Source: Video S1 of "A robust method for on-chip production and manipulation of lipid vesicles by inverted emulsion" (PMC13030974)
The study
The authors make cell-sized lipid vesicles in a two-well chambered glass slide, by centrifuging water-in-oil droplets through a lipid-covered oil-water interface, and image them in the same slide. There are no living cells.

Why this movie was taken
It is part of the basic characterisation of the vesicles, a calcein encapsulation assay with no pore protein or inducer added. The vesicles hold 10 µM calcein (green, a water-soluble dye that reports the vesicle interior) with sucrose inside and glucose outside. The membrane is probably DOPC with 0.5% DiD, as in the related figure; no separate DiD colour is seen in the two frames supplied. Single confocal panel, 63x objective. The printed clock runs from 00:00 to 01:00, read as hours:minutes because the methods give one frame every 5 min (13 frames, 1 h); the related plot in the paper covers 30 min. Scale bar 20 µm.

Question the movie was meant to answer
How does the calcein signal inside and outside the vesicles, and the vesicles' appearance, compare over time?

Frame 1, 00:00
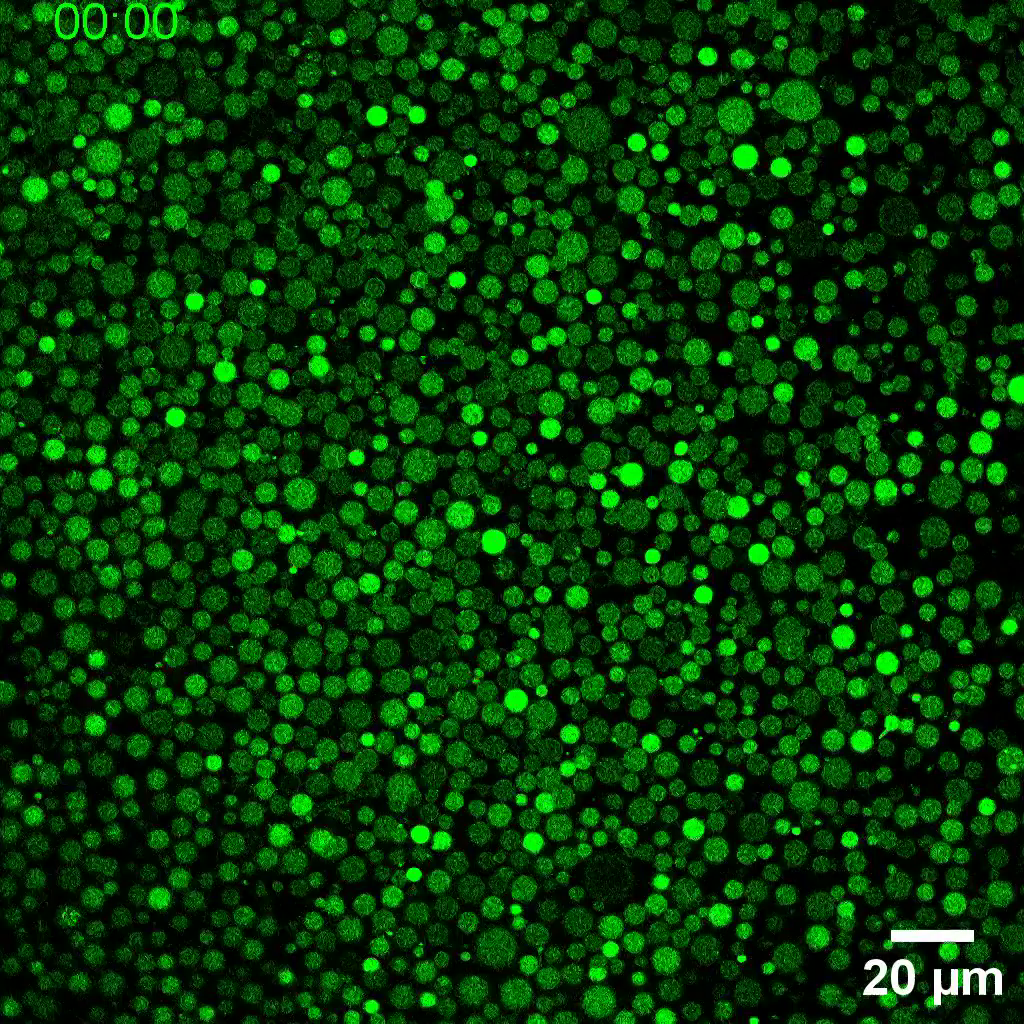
These are cell-sized lipid compartments with no living machinery: each is a membrane, probably a DOPC bilayer, around a sucrose solution carrying calcein. Centrifugation drives lipid-coated water droplets through a second lipid layer at the oil-water interface, completing the bilayer. Sucrose makes the vesicles denser than the glucose outside, which probably explains their crowded layer in this focal plane. Calcein is highly charged near neutral pH and crosses intact bilayers very slowly. At 10 µM it should be little self-quenched, so leakage should dim a vesicle. With no pore protein added, the hour tests the membrane's own barrier and stability.

At the start, the barrier is established: calcein fills about a thousand mostly round vesicles, typically 3 to 8 µm across with a few near 12 µm, while the gaps between them are nearly dark. Loading is uneven. Some vesicles are far brighter than their neighbours, although the brightest tenth are no smaller than the rest, and the largest dim vesicle is almost empty. Unequal encapsulation, droplet shrinkage in oil or leakage during transfer could each contribute. A rare tailed vesicle suggests excess or tethered membrane. A few vesicles are elongated or two-lobed, such as one near the centre about 12 by 8 µm; each could be an adhering pair or a single lumen. One frame cannot measure leakage, and escaped dye would be diluted in the well, so calcein retained within individual vesicles will be the stronger test.

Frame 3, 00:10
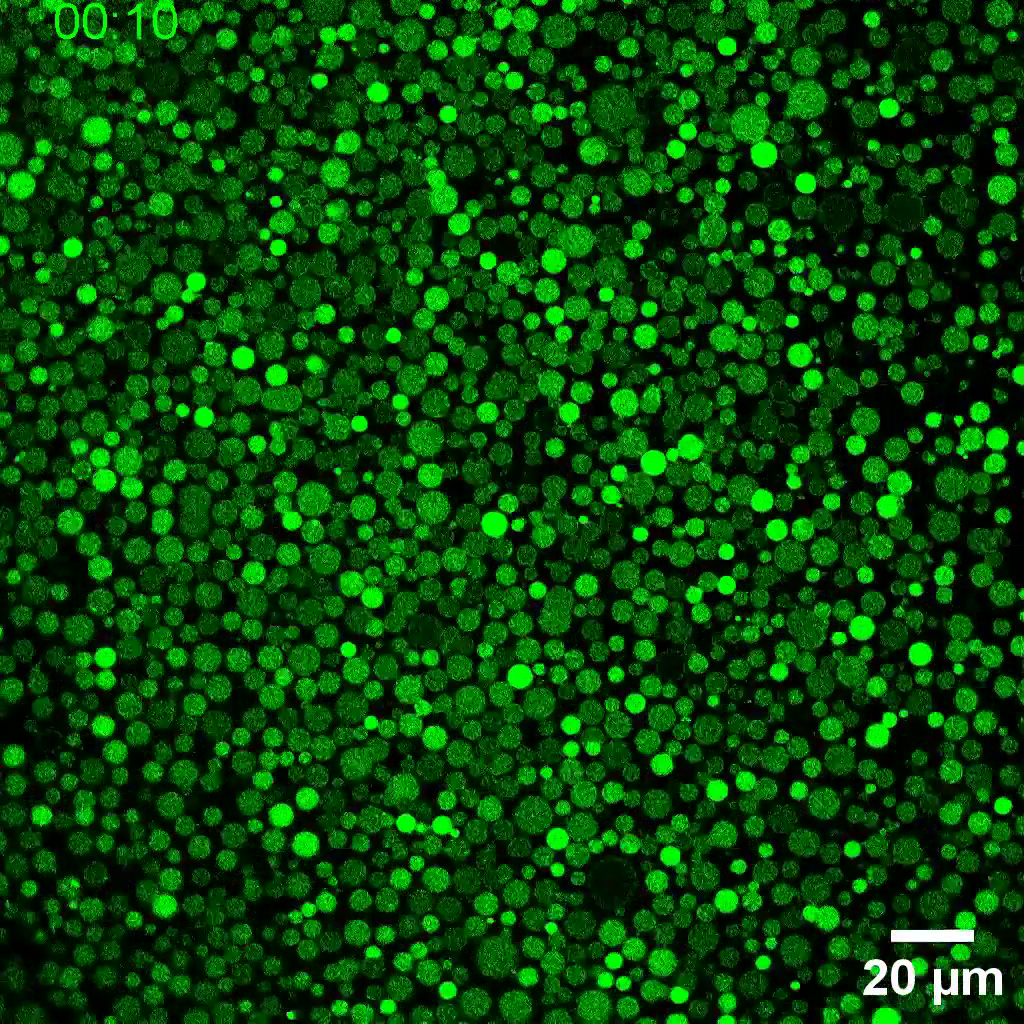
The membranes are holding most of their calcein: after 10 minutes the vesicles are still filled and round, and the gaps between them remain nearly dark. Bright vesicles that can be followed stay bright, so widespread leakage has not occurred. Many vesicles look slightly brighter, but with little dye outside to import, a small change in focus or settling into the plane is more likely than uptake. The large empty vesicle stays empty.

A few large, already dim vesicles look darker than at the start while their neighbours do not. These may be leaking through individual membrane defects, but their signal is too low to exclude a focus effect.

The vesicles also shift by several micrometres, often alongside their neighbours, so they are not firmly stuck to the glass. Slow flow probably adds to Brownian motion. Despite repeated contacts, no fusion or bursting is clear, as expected for DOPC bilayers without a fusion trigger.

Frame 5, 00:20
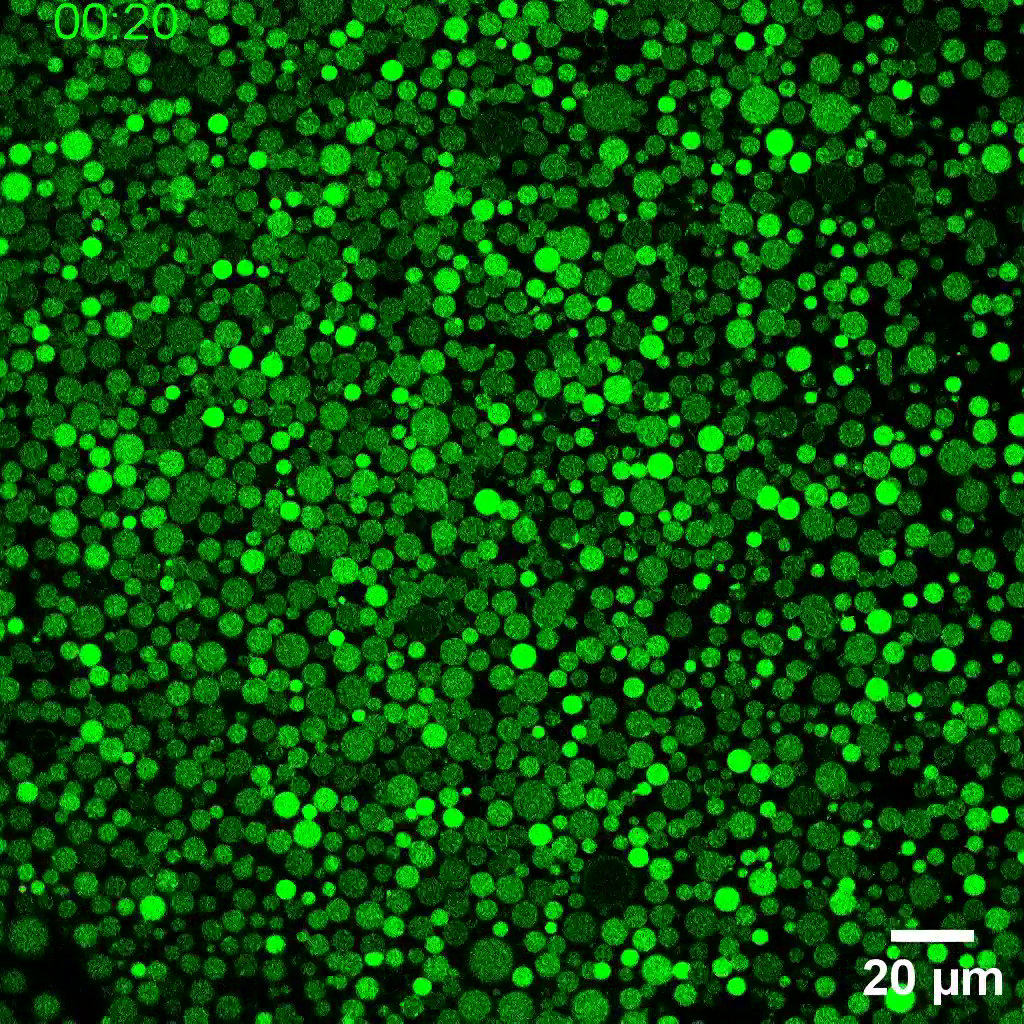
The calcein barrier is still holding at 20 minutes. The vesicles stay full and the spaces between them nearly dark, and bright and dim neighbours keep their contrast, so neither widespread leakage nor obvious dye exchange between vesicles has occurred. Vesicles that can be followed keep brightening, now by roughly 20% since the start. Osmotic shrinkage would need their diameters to fall by about 6% to concentrate the dye this much, and no such fall is visible, so settling, focus or illumination remain more likely. That drift, and the saturation of the brightest vesicles, could hide small losses.

The large dim vesicles have not become progressively darker, which weakens my earlier suggestion of ongoing leakage. They may instead have been poorly loaded or lost dye before imaging. The large empty vesicle also stays empty and intact, as expected when almost no outside dye is available to enter.

Contacts remain reversible: one bright pair moves apart while another comes together, and all four vesicles stay distinct. The bilayers probably touch without adhering strongly or merging. Local rearrangement continues in different directions, so Brownian motion and slow flow remain likely. A rod-shaped vesicle about 9 µm long is now in view; it could be deformed, but its origin is unclear.

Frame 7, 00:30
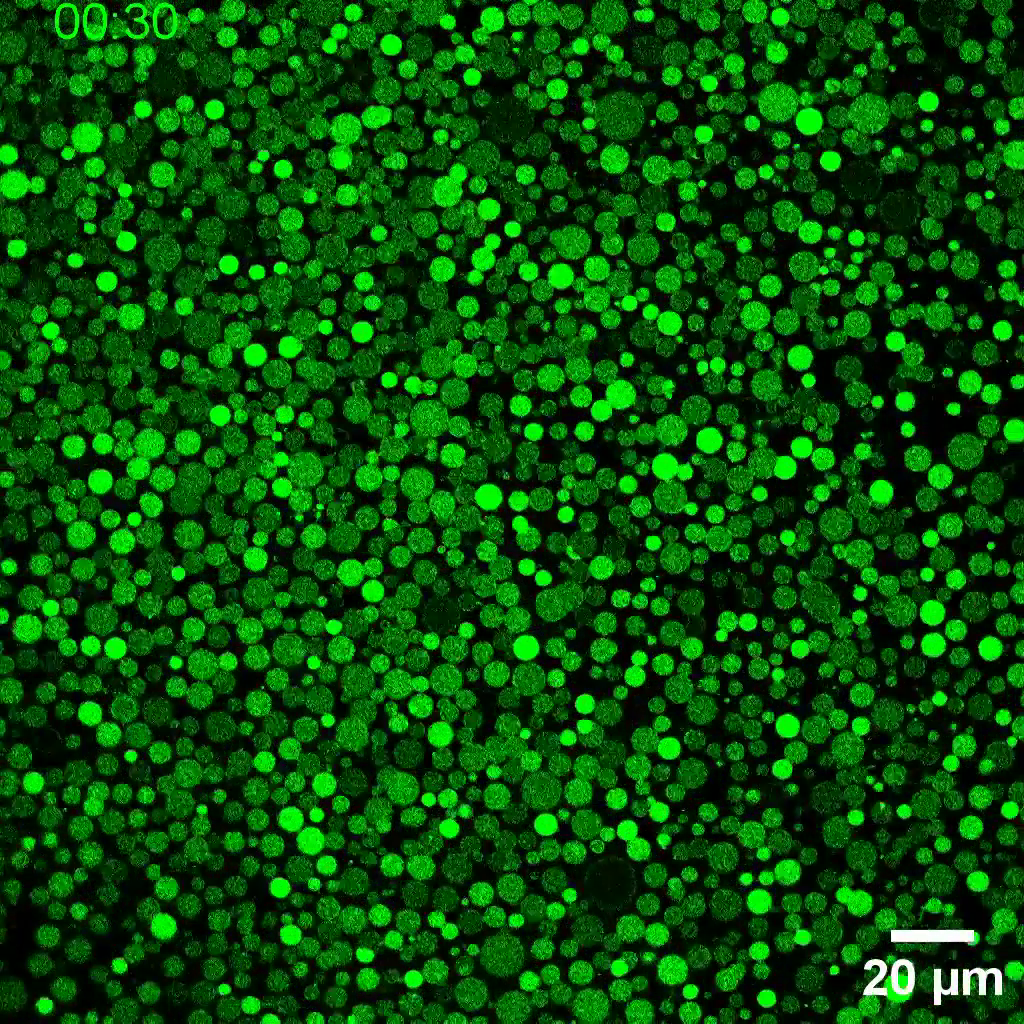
The bilayers are still retaining calcein at 30 minutes. Vesicles that can be followed stay filled, bright and dim neighbours keep their contrast, and the gaps remain nearly dark. The earlier brightening has nearly levelled off, with only about 2% gained in these ten minutes, and there is no general dimming, so neither widespread leakage nor strong bleaching is evident. Modest losses could still be hidden in the saturated vesicles.

Packing is little changed overall: the right half is more loosely packed, as it has been from the start, while a formerly open patch at the lower left has gained dim vesicles. Redistribution, including movement through the focal plane, probably explains this local filling. Some vesicles travel almost 10 µm, but the large empty one barely moves and may be pinned to the glass.

One bright pair pivots, touches and separates slightly without merging or sharing dye, supporting reversible contact between intact bilayers. The earlier rod-shaped vesicle is probably still there, partly hidden beside a round neighbour. A large dim vesicle looks oval, but it was already elongated at 00:00, so this is not a new deformation. Spare membrane could keep it that shape, and two overlapping or adhering vesicles could look similar.

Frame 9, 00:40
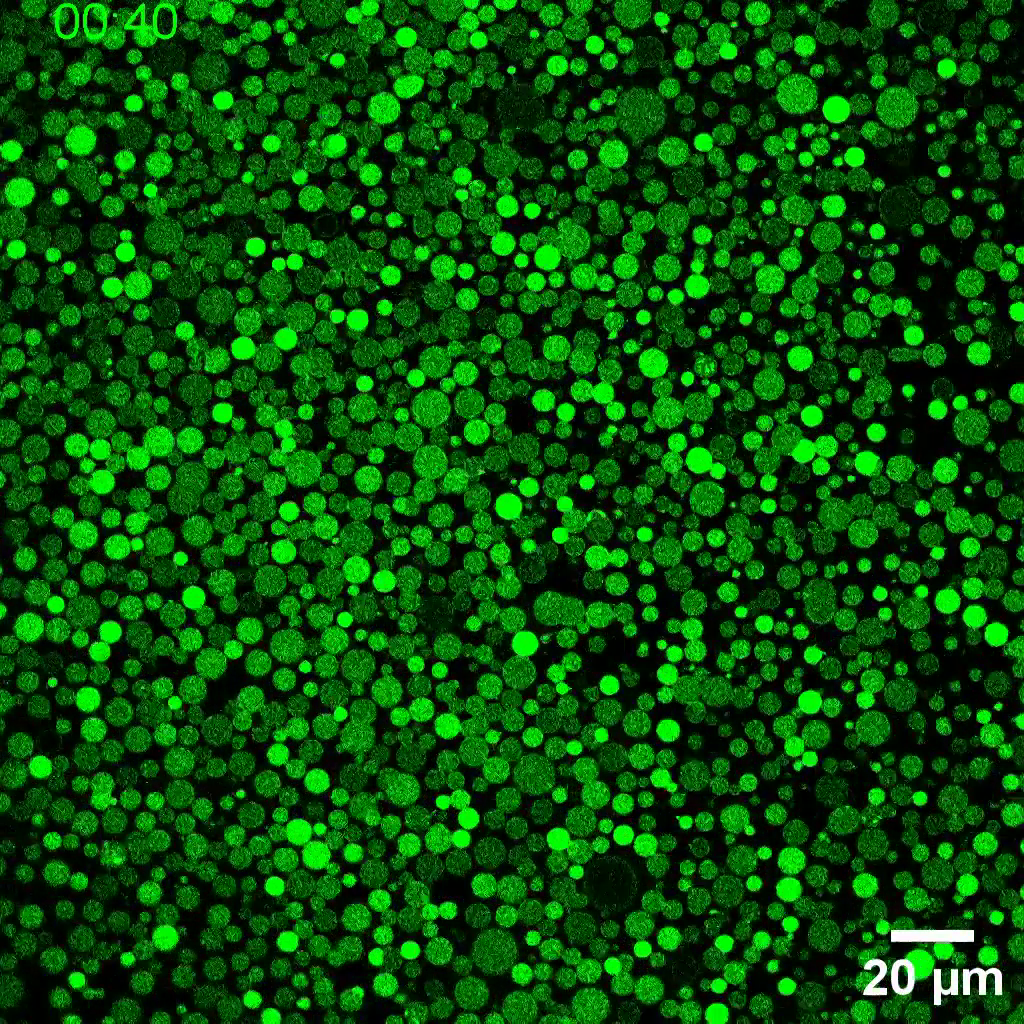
The membranes are still holding their calcein at 40 minutes: vesicles that can be followed stay filled, bright and dim neighbours remain distinct, and the gaps stay nearly dark. This still argues against widespread leakage. One bright vesicle in the sparser region is no longer identifiable, and leaving the focal plane cannot be told from bursting, because released dye would dilute quickly.

The layer keeps rearranging. Vesicles near the top travel about 5 to 8 µm in roughly the same direction, while some elsewhere barely move, as expected if slow local flow adds to Brownian motion. A touching bright pair separates without merging or visibly equalising its dye. The large empty vesicle again stays in place, supporting pinning.

The large oval vesicle remains elongated but changes orientation, which modestly favours a deformable membrane with excess area, though two overlapping vesicles could still look similar. The rod-shaped vesicle is again clear in the sparse region, close to where it was at 00:20 but turned. The two-lobed vesicle near the centre, present since 00:00, has rotated by about a quarter turn and now lies as a pill-shaped outline of about the same size. Lobes that turn together must be joined or adhering, so chance overlap is unlikely. No dark seam or strong difference in dye separates them. They could be two adhering vesicles or one lumen from a fusion before imaging; a fused pair keeps more membrane than a sphere of its volume needs, so it need not round up. Fusion was not seen to happen.

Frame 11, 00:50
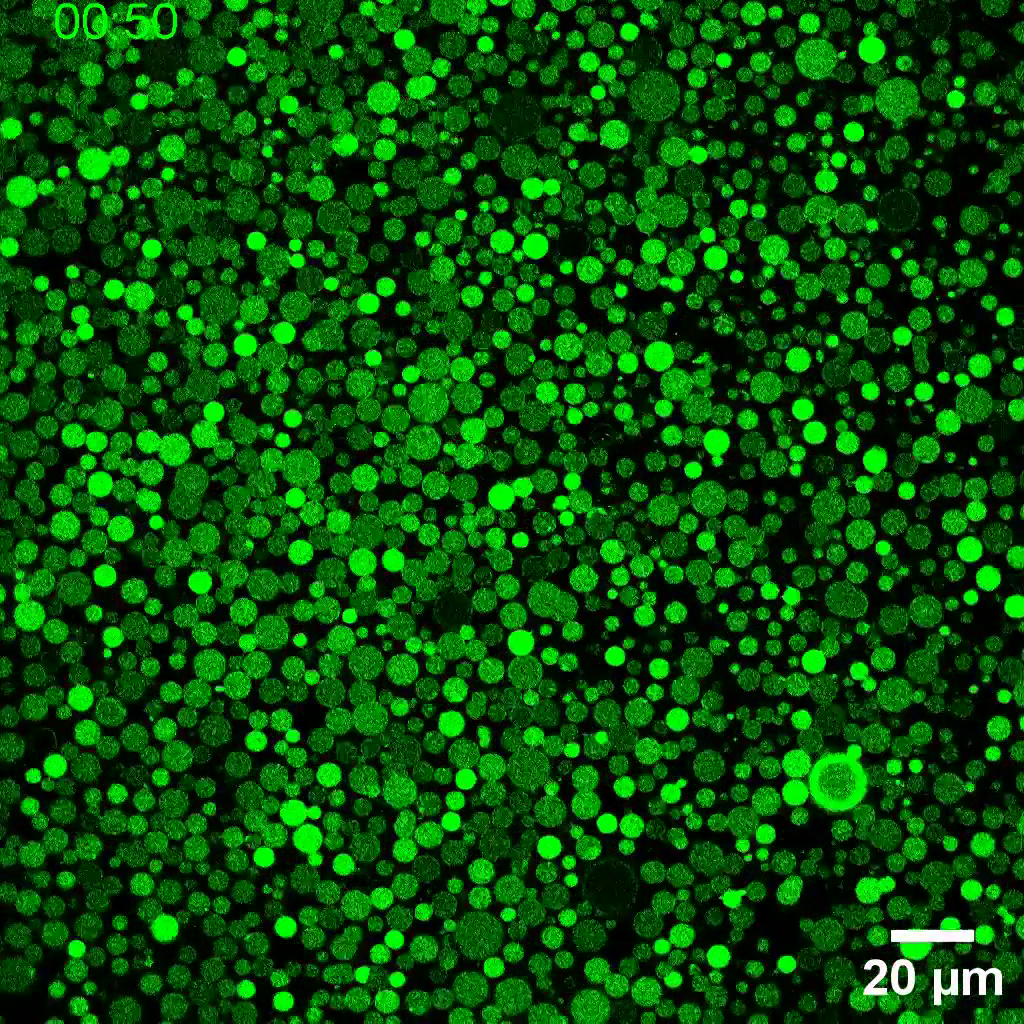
The bilayers still hold their calcein at 50 minutes: vesicles remain filled, bright and dim neighbours keep their contrast, and the gaps stay dark.

A new object, about 13 to 14 µm across, has come into view by 00:45 with its structure already formed: a bright shell around a dimmer core. The shell is roughly 3 µm thick, far thicker than a single bilayer. It may be the calcein-rich lumen of one vesicle enclosing a dimmer vesicle, perhaps trapped together during transfer, but a dye-coated oil droplet or multilayered membrane is possible.

This object travels roughly 40 µm between 00:45 and 00:50, too directed for Brownian motion at this size. At that speed it could have come in from beyond the nearby edge of the field. A bright pair beside its path shifts about 15 µm the same way without merging, so local flow or pushing probably moves both. The large empty vesicle stays put, supporting pinning.

The two-lobed, pill-shaped vesicle persists near the centre, as it has since the start, though a deformed vesicle and an adhering pair remain indistinguishable.

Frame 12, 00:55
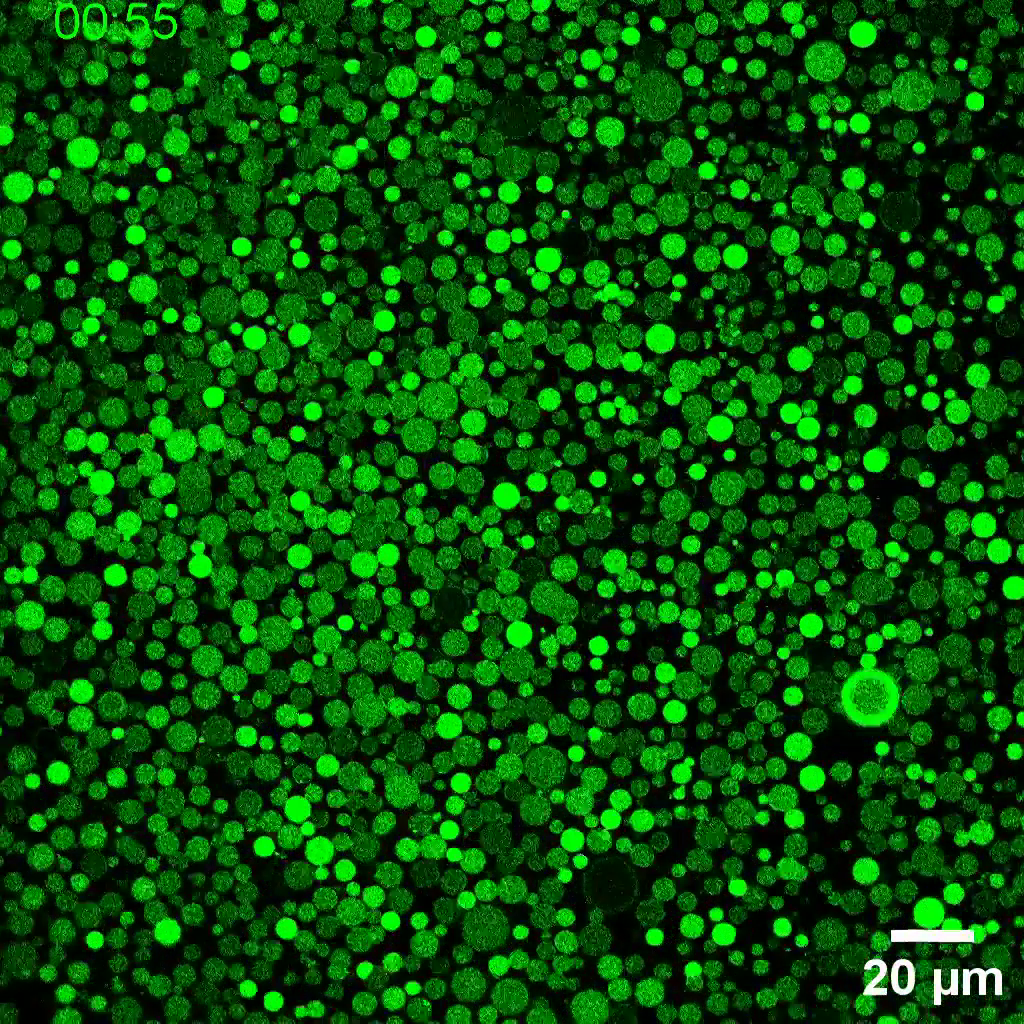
The vesicles still retain their calcein at 55 minutes: bright and dim neighbours keep their contrast, and the spaces between them stay nearly dark.

The shelled object has moved another 20 µm or so with the same diameter and a core still dimmer than its shell. If it is one vesicle inside another, the inner membrane is also keeping two calcein pools separate. An oil droplet is now less likely, since oil lighter than water should float out of this layer, though sticking to vesicles could hold it down.

Some bright vesicles ahead of the object shift about 5 to 7 µm roughly the same way, but much of the right half moves only 1 to 3 µm or in other directions, so any flow is local and uneven. The object outpaces them all and leaves a vesicle-poor gap behind it. Its greater height may reach faster flow above the glass. The nearby bright pair shifts only 4 to 5 µm and separates as two vesicles, again without fusion.

The large empty vesicle remains in place, and the pill-shaped outline persists.

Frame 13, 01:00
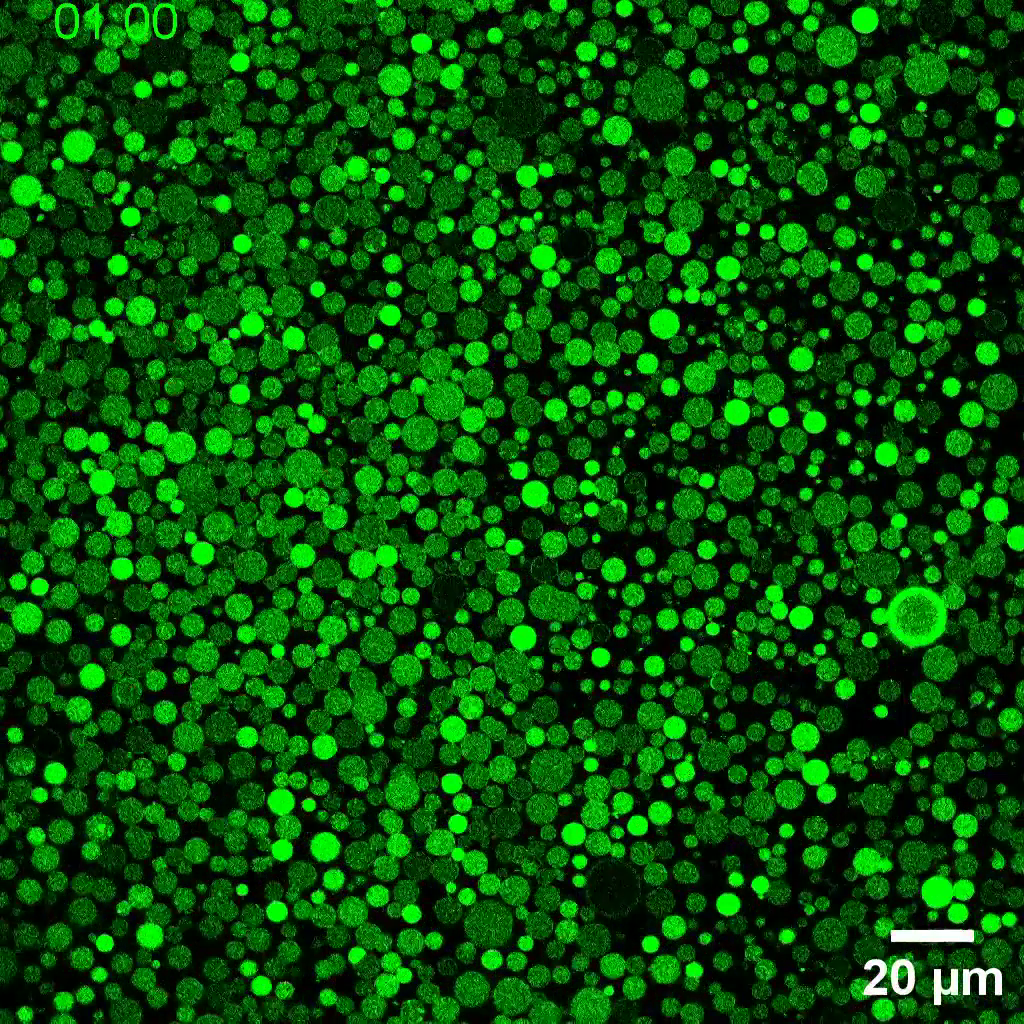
The bilayers complete the hour still holding their calcein: vesicles remain filled, bright and dim neighbours keep their contrast, and the spaces between stay nearly dark. Across the movie there is no sign of widespread leakage or dye exchange, and no fusion is seen to happen. Small losses from saturated vesicles, and bursting of individual ones that left view, remain possible.

The shelled object travels another 22 µm or so. The vesicle-poor gap left farther back along its path persists, but no fresh gap opens directly behind it. Its core now looks slightly wider and its shell thinner, at nearly the same overall diameter. That is what a focal plane closer to the middle of nested spheres would show, so it modestly favours one vesicle inside another, although a thick-walled structure would look alike.

A few bright vesicles in the right half shift about 4 µm roughly the same way as the object, while most of the layer, left and right, shows little common drift, so flow remains local. Two bright vesicles that were touching there separate intact. The large empty vesicle and the pill-shaped outline persist, the former probably pinned. A second nearly empty vesicle, at the upper right, has also stayed within about 2 µm of its 00:00 position, while large filled vesicles near the top have travelled 10 to 20 µm since 00:30. Emptiness and immobility therefore seem linked.

